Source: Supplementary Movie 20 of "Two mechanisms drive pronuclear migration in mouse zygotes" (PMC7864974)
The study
The authors inject mRNAs into mouse eggs, fertilize them in vitro and film the live zygotes, disturbing parts of the cytoskeleton and vesicle system to study how the male and female pronuclei change position.

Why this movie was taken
It compares single and combined treatments. All zygotes express H2B-mCherry (DNA, magenta) and MyrGFP (cell surface, white). Four labelled panels: top left, SNAP-Rab11a with DMSO (control); top right, SNAP-Rab11a with 10 µM nocodazole, which depolymerizes microtubules; bottom left, SNAP-Rab11a-S25N (dominant-negative) with DMSO; bottom right, Rab11a-S25N with nocodazole. In the matching figure, DNA is a maximum projection of the whole cell and the surface is one equatorial section. The printed clock runs from 0.00 h (pronuclear formation) to 10.00 h, with about 15 min between frames. Scale bars 10 µm. Male and female DNA are not labelled in the movie. Three panels are black in the last frame; no reason is given.

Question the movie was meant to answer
How do the positions of the pronuclei, relative to the cell centre and to each other, compare over time among the four conditions?

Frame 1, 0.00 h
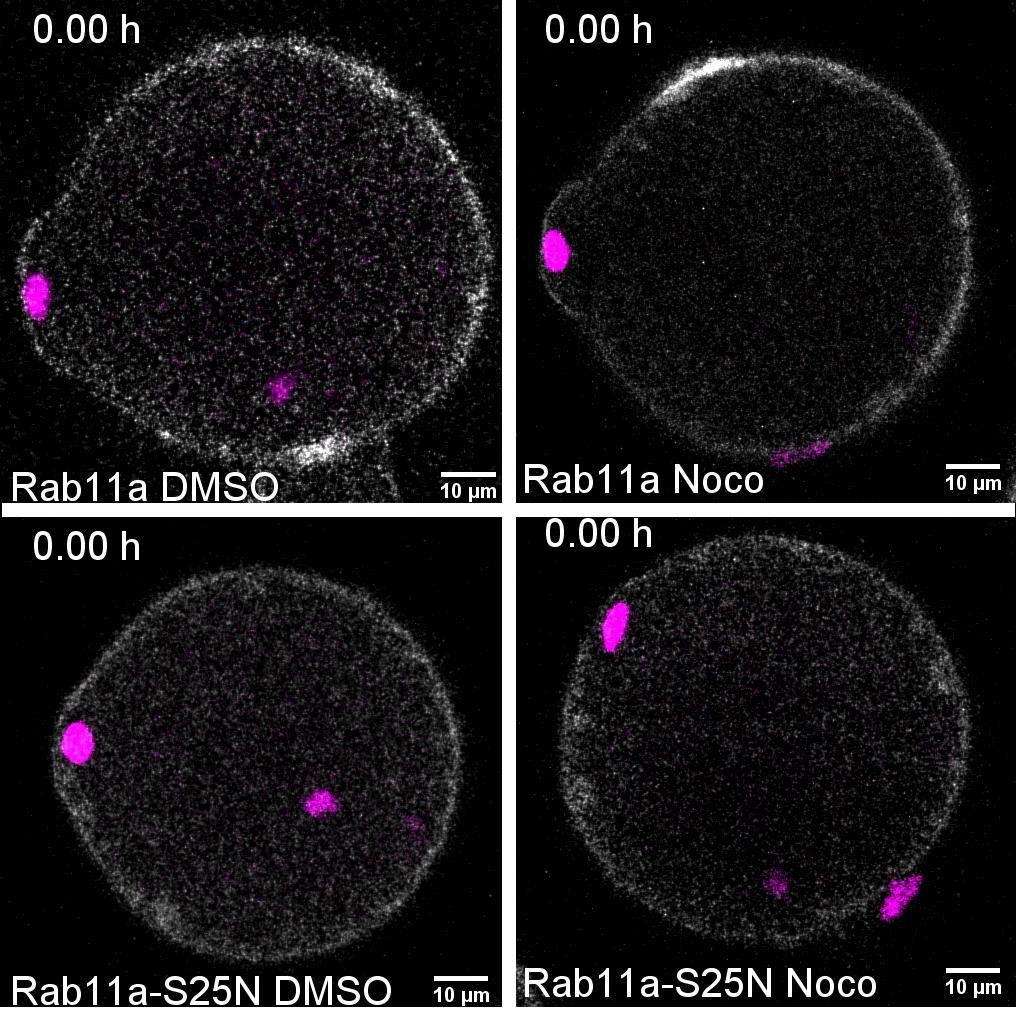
Each panel is a newly fertilized mouse egg in which two parental chromatin masses are becoming pronuclei, which normally gather near the cell centre before the first mitosis. Mouse zygotes lack sperm-derived centrioles, so their microtubules grow from dispersed organizing sites, along which dynein can haul cargo. In mouse oocytes, Rab11a-positive vesicles also recruit actin nucleators and organize a dynamic cytoplasmic actin network. Nocodazole removes the microtubules, while Rab11a-S25N, held in its GDP-bound form, blocks Rab11a function. Combining them tests whether the two systems contribute separately to pronuclear movement.

At pronuclear formation, every zygote carries one compact, intensely H2B-mCherry-labelled mass at the cortex. In three of them MyrGFP outlines a bulge around it, pronounced with nocodazole alone and shallow with S25N alone; this is probably the fertilization cone. The mass is therefore probably paternal, as sperm chromatin exchanges protamines for egg histones and could load abundant tagged H2B. Weaker masses elsewhere are probably maternal chromatin and second polar body DNA, such as the elongated mass at the surface in the double treatment. The deep-looking mass in S25N with DMSO may lie nearer the cortex, since projection collapses depth. No panel has two centred pronuclei yet, so the presumed male starts peripherally in all four.

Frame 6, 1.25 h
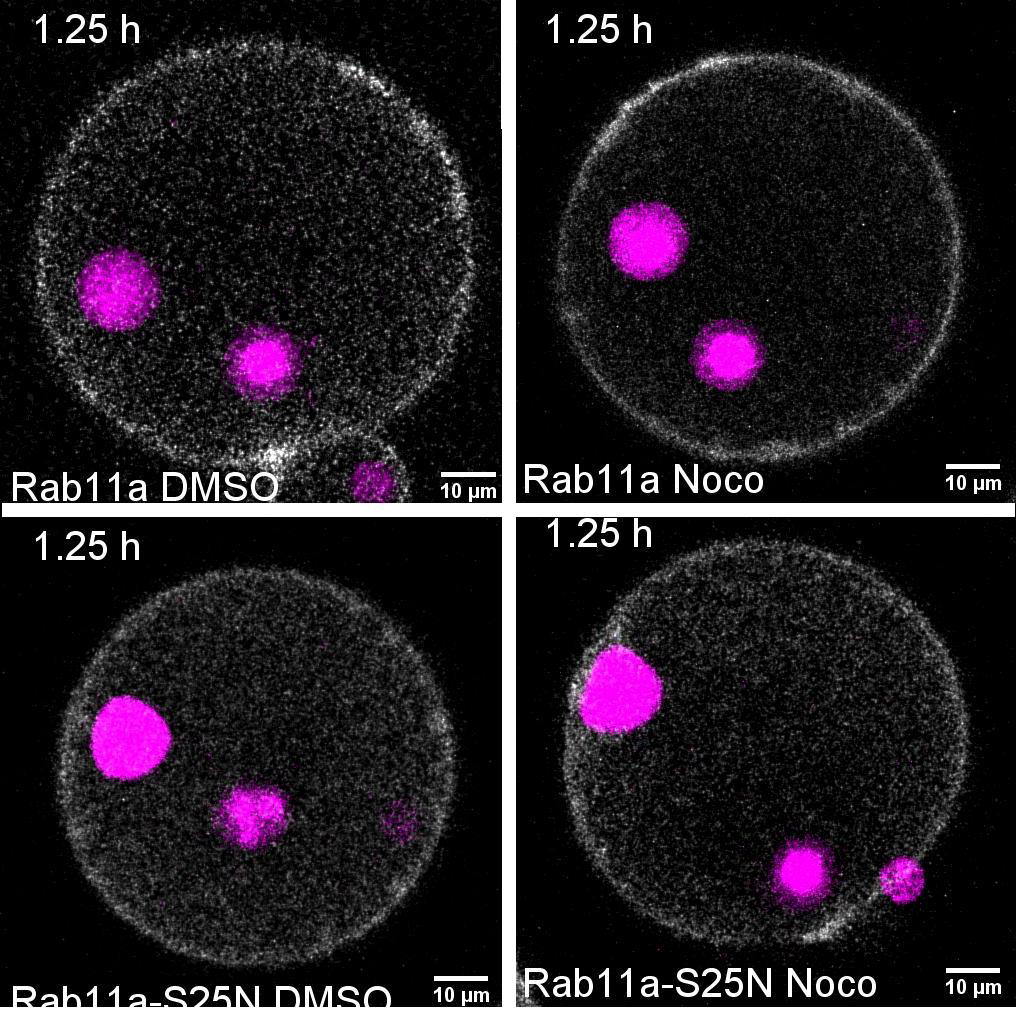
All four zygotes rebuild nuclei around the parental chromatin: the compact H2B-mCherry masses swell into larger, mostly rounded bodies, the presumed male reaching about 15 µm, consistent with decondensation and nuclear import. Neither treatment prevents this; position is what differs.

In the control, the male leaves the cortex mainly in the first half hour, as the cone flattens, then slows. Nocodazole spares this step: the male and the surface-lying mass each move 8-9 µm inward between 0.25 and 0.50 h, identifying the latter as maternal. Early inward movement therefore does not require intact microtubules, and may depend on cone flattening and actin pushing.

With S25N alone, the low bulge flattens too, but the male's trailing edge draws in only about 6 µm, half the control's 12 µm, leaving a narrow gap from the cortex, while the presumed female shifts about 4 µm toward the centre. Under both treatments, the male stays pressed against the cortex, its trailing edge drawing in only about 2 µm, and the female stays peripheral, hinting at additive defects, though each condition is one zygote. There, the surface mass rounds up outside the egg, supporting polar body DNA.

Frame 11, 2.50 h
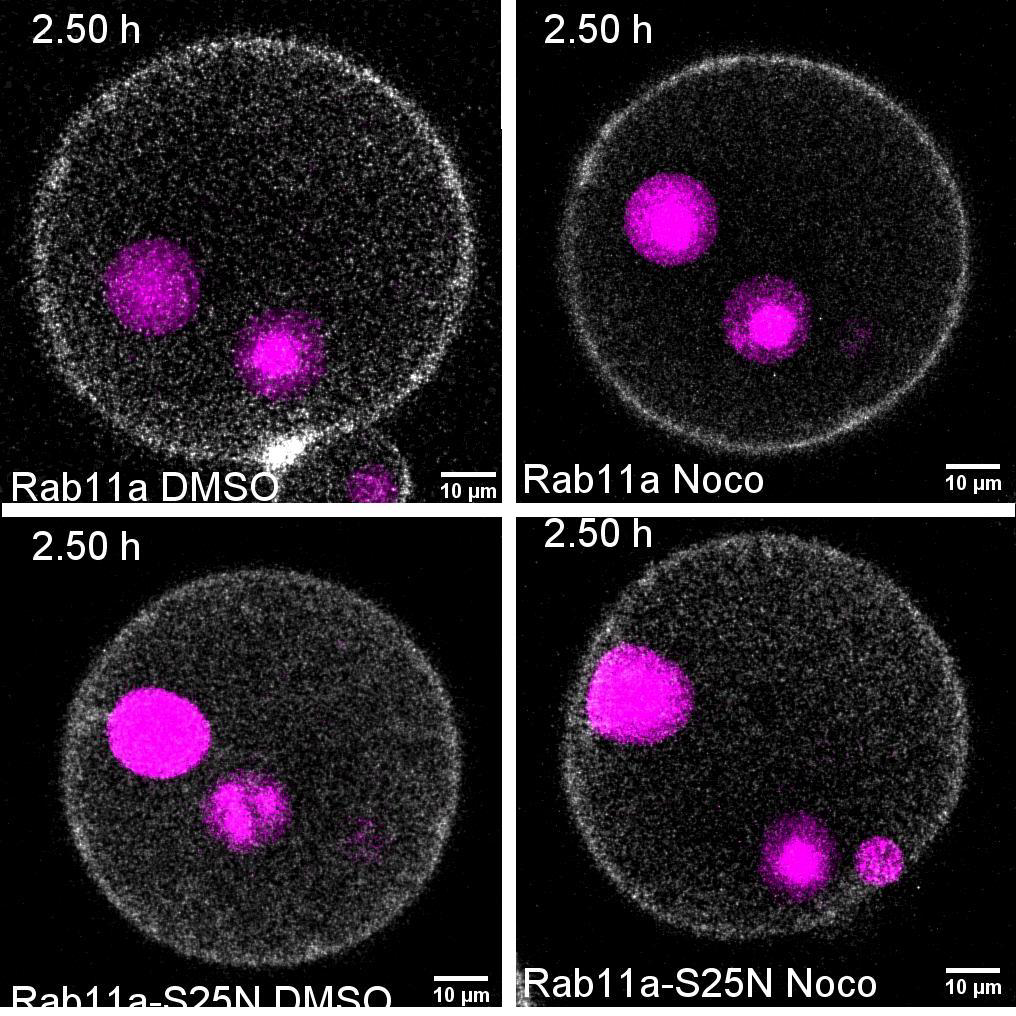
The pronuclei keep swelling in all four zygotes, and the ways they move begin to differ. In the control, the male continues its slower inward travel, by 6-7 µm, and its H2B-mCherry thins as it reaches roughly 18 µm, while the female's distance from the centre hardly changes.

With nocodazole, the female moves about 7 µm closer to the centre, while the male gains about 3 µm by 2.00 h and then stops, so their spacing stays near 26 µm. Some inward movement can therefore proceed without microtubules, probably through actin and vesicle activity, without drawing the two pronuclei together.

With S25N alone, the male's trailing edge draws in by only 1-2 µm more, so its gap from the cortex stays about half the control's. It mainly enlarges and lengthens, to about 20 by 17 µm, and its centre shifts about 4 µm inward. A nearly stationary female lies ahead of it, so their spacing narrows from about 27 to 22 µm, as expected if dynein pulls along microtubules, though growth contributes to the shift.

Under both treatments, the male enlarges while its outer edge stays against the cortex, so growth explains most of its apparent shift; the female gains only about 2 µm. The polar body DNA now overlaps the egg in projection, so some egg rotation is possible.

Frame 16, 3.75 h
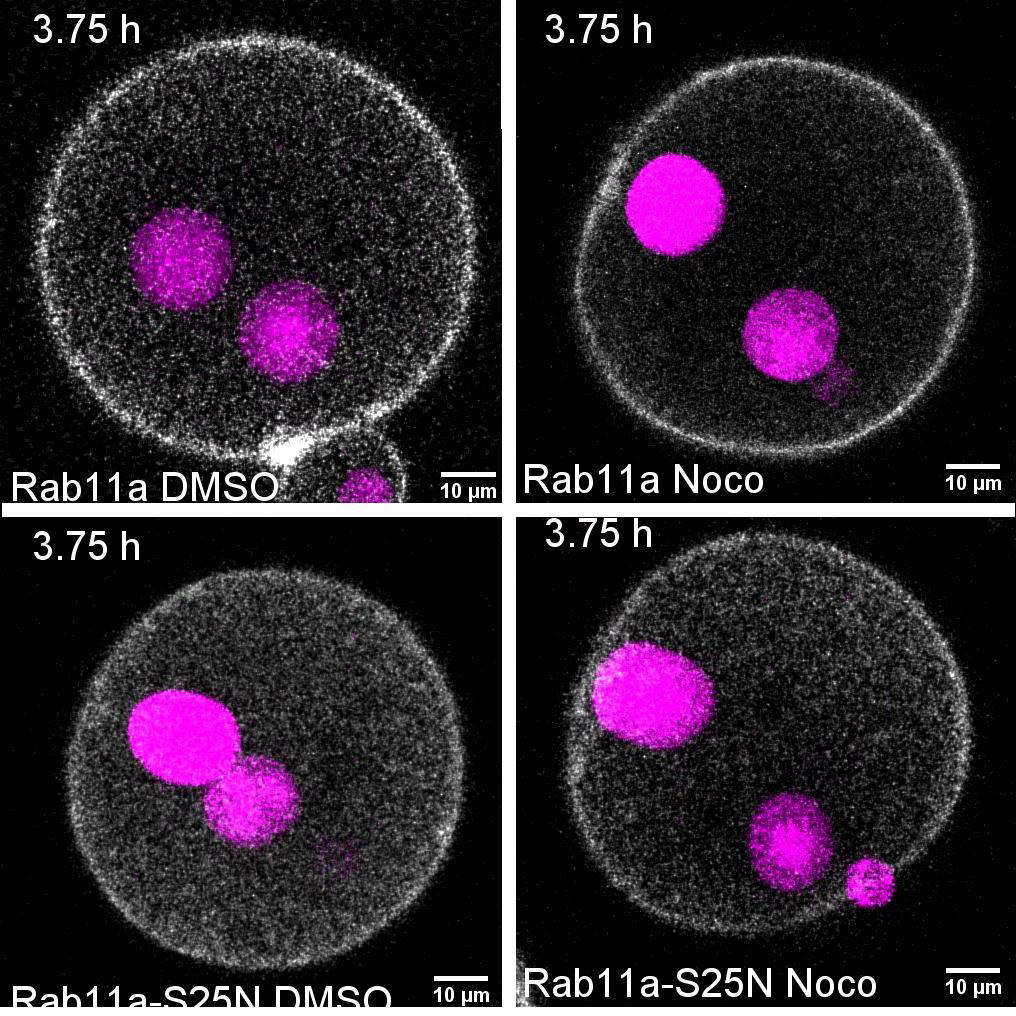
With microtubules intact, the zygotes now bring their pronuclei together while moving them inward. In the control, the male gains about 6 µm toward the centre and the female 3-4 µm, narrowing their spacing from about 26 to 24 µm. With S25N alone, the male now draws clearly inward and steadily approaches a slower female; spacing falls from about 22 to 17 µm and their outlines touch, although projection cannot prove contact. Microtubule-based attraction therefore probably survives Rab11a inhibition.

With nocodazole alone, the pronuclei instead separate from about 26 to 32 µm, mostly before 3.25 h. Both lose 2-3 µm of central position, and the male's gap from the cortex narrows from about 10 to 4 µm. The early inward movement without microtubules is thus not held here. Cell rotation could exaggerate the loss, since the faint presumed polar body DNA also shifts by about 10 µm.

Under both treatments, the male remains against the cortex; its growth and the female's roughly 3 µm inward shift reduce spacing, but leave about 37 µm. Dense maternal H2B-mCherry cores lose contrast against the nucleoplasm throughout, consistent with continuing decondensation and import, so pronuclear maturation continues despite poor positioning.

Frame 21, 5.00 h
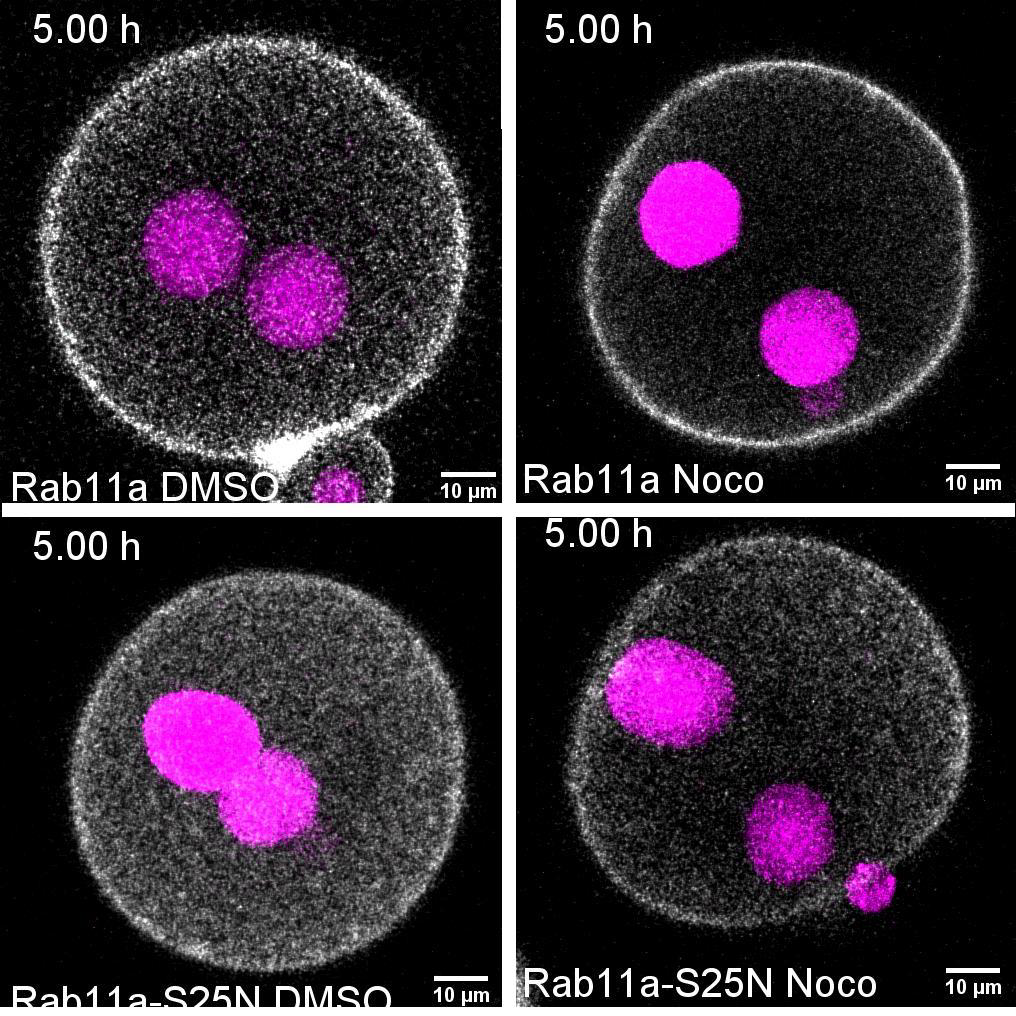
With microtubules intact, the zygotes keep drawing their pronuclei together and inward. In the control, the female gains about 5 µm toward the centre and the male about 3 µm, so their spacing falls from about 24 to 21 µm. With S25N alone, the already apposed pair moves inward slowly by 2-3 µm with little change in spacing, probably because mutual attraction is nearly complete while centring lags.

With nocodazole alone, the male recovers about 3 µm of central position but the female gains none, leaving them about 31 µm apart; the faint polar body DNA again shifts around the female, so rotation may contribute. Separation has stopped, but the pronuclei have not yet begun to converge.

Under both treatments, the male's trailing edge shifts about 2 µm toward the centre, but the egg flattens over it by almost as much, so the male still lies just beneath the cortex. The egg is now about 78 by 70 µm, having been nearly round. This flattening, continued nuclear growth and a small inward shift of the female reduce the spacing to about 34 µm, so little of it need be transport. The polar body hardly moves, arguing against rotation.

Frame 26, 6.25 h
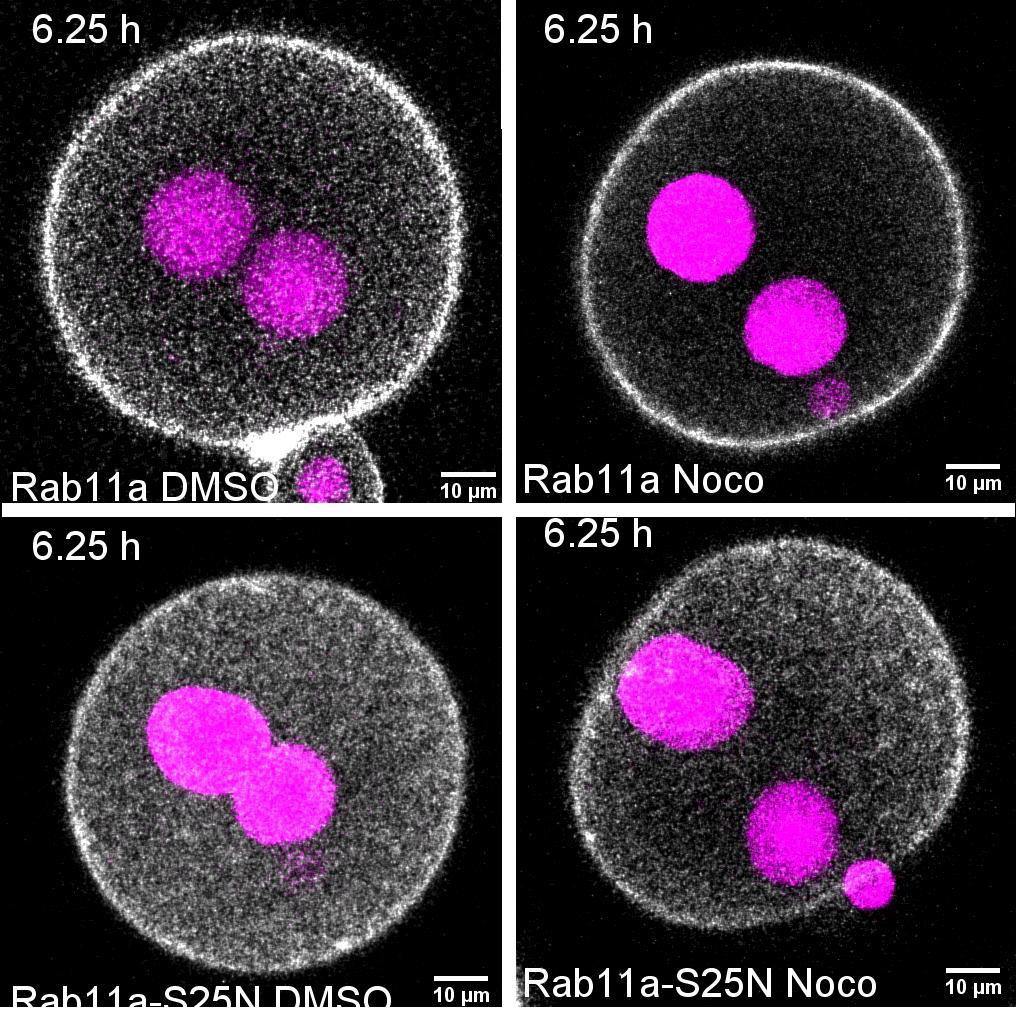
Without microtubules, the nocodazole-only zygote now moves its pronuclei inward again: the male nears the cell centre by about 4 µm and the female by about 2 µm, and their spacing falls from about 31 to 25 µm, mostly after 5.25 h. The female moves away from the faint polar body DNA, so rotation alone does not explain this. Nocodazole therefore does not abolish convergence. Independent transport to a shared centre, probably driven by actin and Rab11a vesicles, would narrow the gap, but the pair's midpoint stays about 6 µm off centre, so the pair as a whole is not yet being centred.

Under both treatments, the male's trailing edge again shifts about 2 µm inward while the egg flattens further around it, to about 79 by 68 µm, leaving the male within a few micrometres of the cortex. The female stays put, about 33 µm away. Microtubule-independent transport is thus much weakened without Rab11a function.

With microtubules intact, little changes. The control pair stays about 21 µm apart near the centre. With S25N alone, the pronuclei remain apposed but about 4 µm off centre, the male gaining only 1-2 µm, so close pairing does not guarantee centring. Female H2B-mCherry brightens there, probably through continued reporter synthesis and import.

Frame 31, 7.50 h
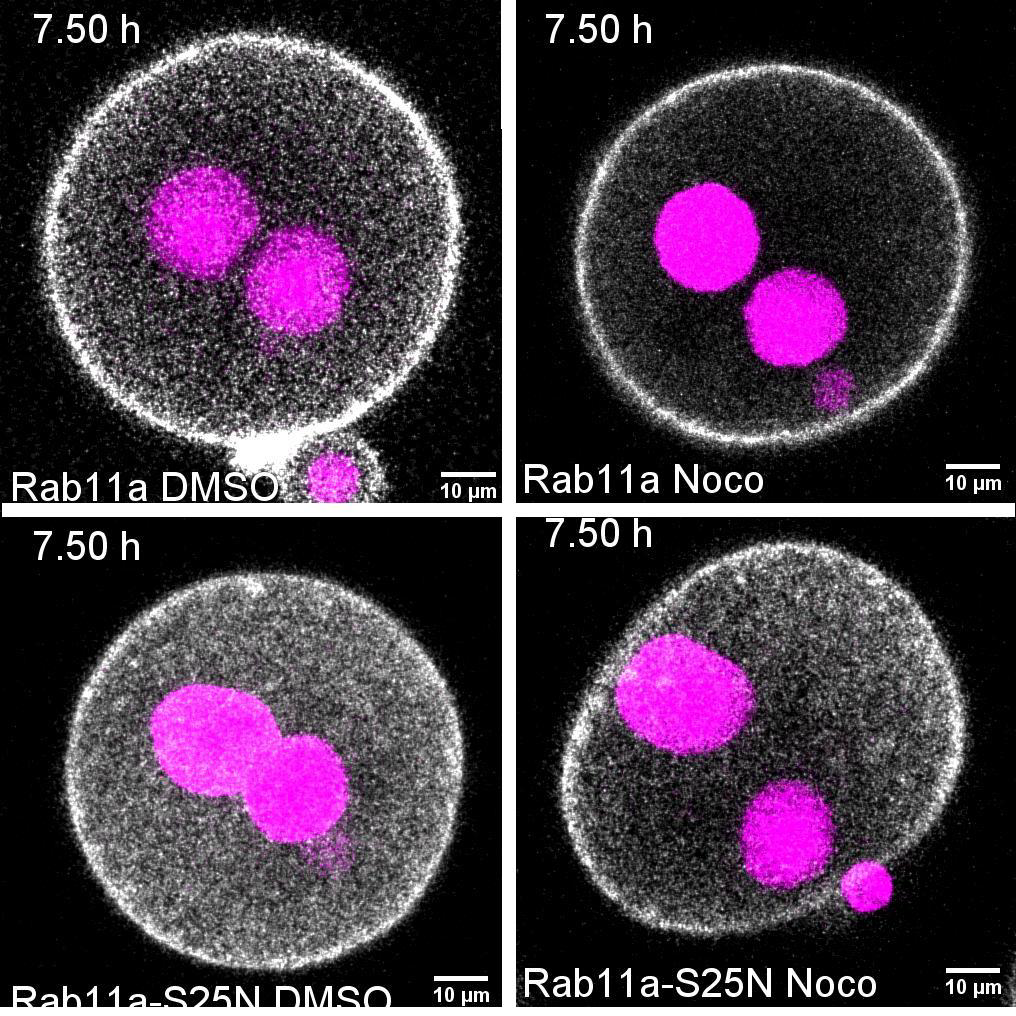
The nocodazole-only zygote continues to bring its pronuclei inward and narrows the gap between them. Each nears the cell centre by 1-2 µm, so their spacing falls steadily from about 25 to 22 µm, approaching the control's. The pair's midpoint improves by less than 1 µm and stays about 5-6 µm off centre, against about 2 µm in the control. Microtubule-independent transport, probably driven by actin and vesicles, could produce this as each pronucleus moves inward on its own path, but the positions cannot exclude some mutual approach. The faint polar body DNA shifts with the female, so some cell rotation or shape change could contribute to her movement.

With S25N alone, the pronuclei stay about 17 µm apart while the pair's midpoint moves from roughly 4 to 2 µm off centre. Rab11a inhibition thus slows centring, but the joined pair gets there, presumably using microtubules.

Under both treatments, the pronuclei stay about 32 µm apart and the male shifts inward by 1 µm at most, supporting the idea that the two systems compensate for each other. The control has reached its plateau, still about 20-21 µm apart.

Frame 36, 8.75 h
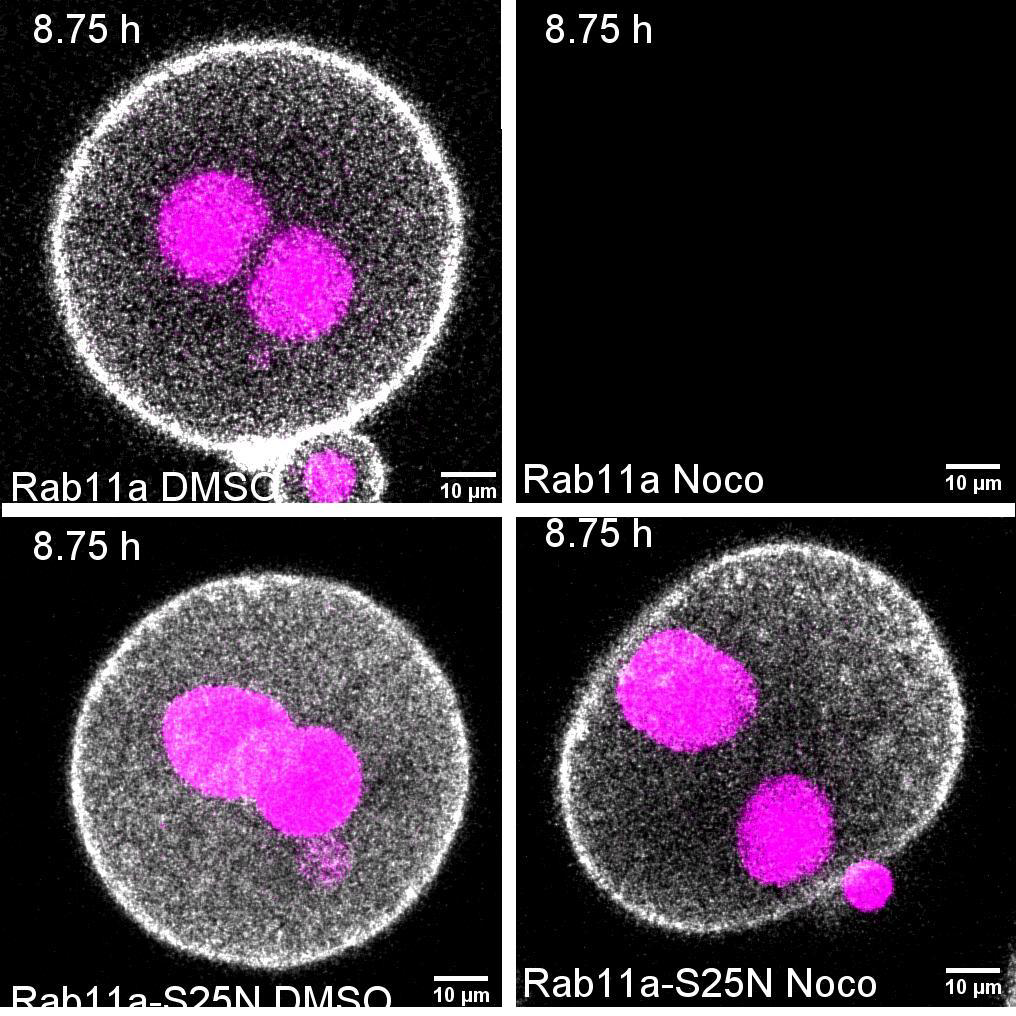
The zygotes have largely finished moving their pronuclei and now hold them in place, still in interphase: H2B-mCherry fills smooth, rounded nuclei with no sign of condensed chromosomes or envelope breakdown. In the control, the central pair closes only from about 20-21 to 19 µm, and H2B-mCherry brightens in both, probably from continued synthesis and import.

With S25N alone, the pair stays about 2 µm off centre, its spacing easing from about 17 to 16 µm, and the outlines overlap more. Once paired and nearly centred, the pronuclei are probably held there by microtubules, although overlap in projection does not show fusion.

Under both treatments, the male remains near the cortex and the pair 31-32 µm apart, so residual transport has all but stopped, while the egg keeps its lopsided, elongated shape. More time alone does not appear to rescue the defect.

The nocodazole-only record ends after 7.75 h, when both intact pronuclei lay about 21 µm apart, close together but with their midpoint still about 5 µm off centre. The missing images say nothing about mitotic entry or death.

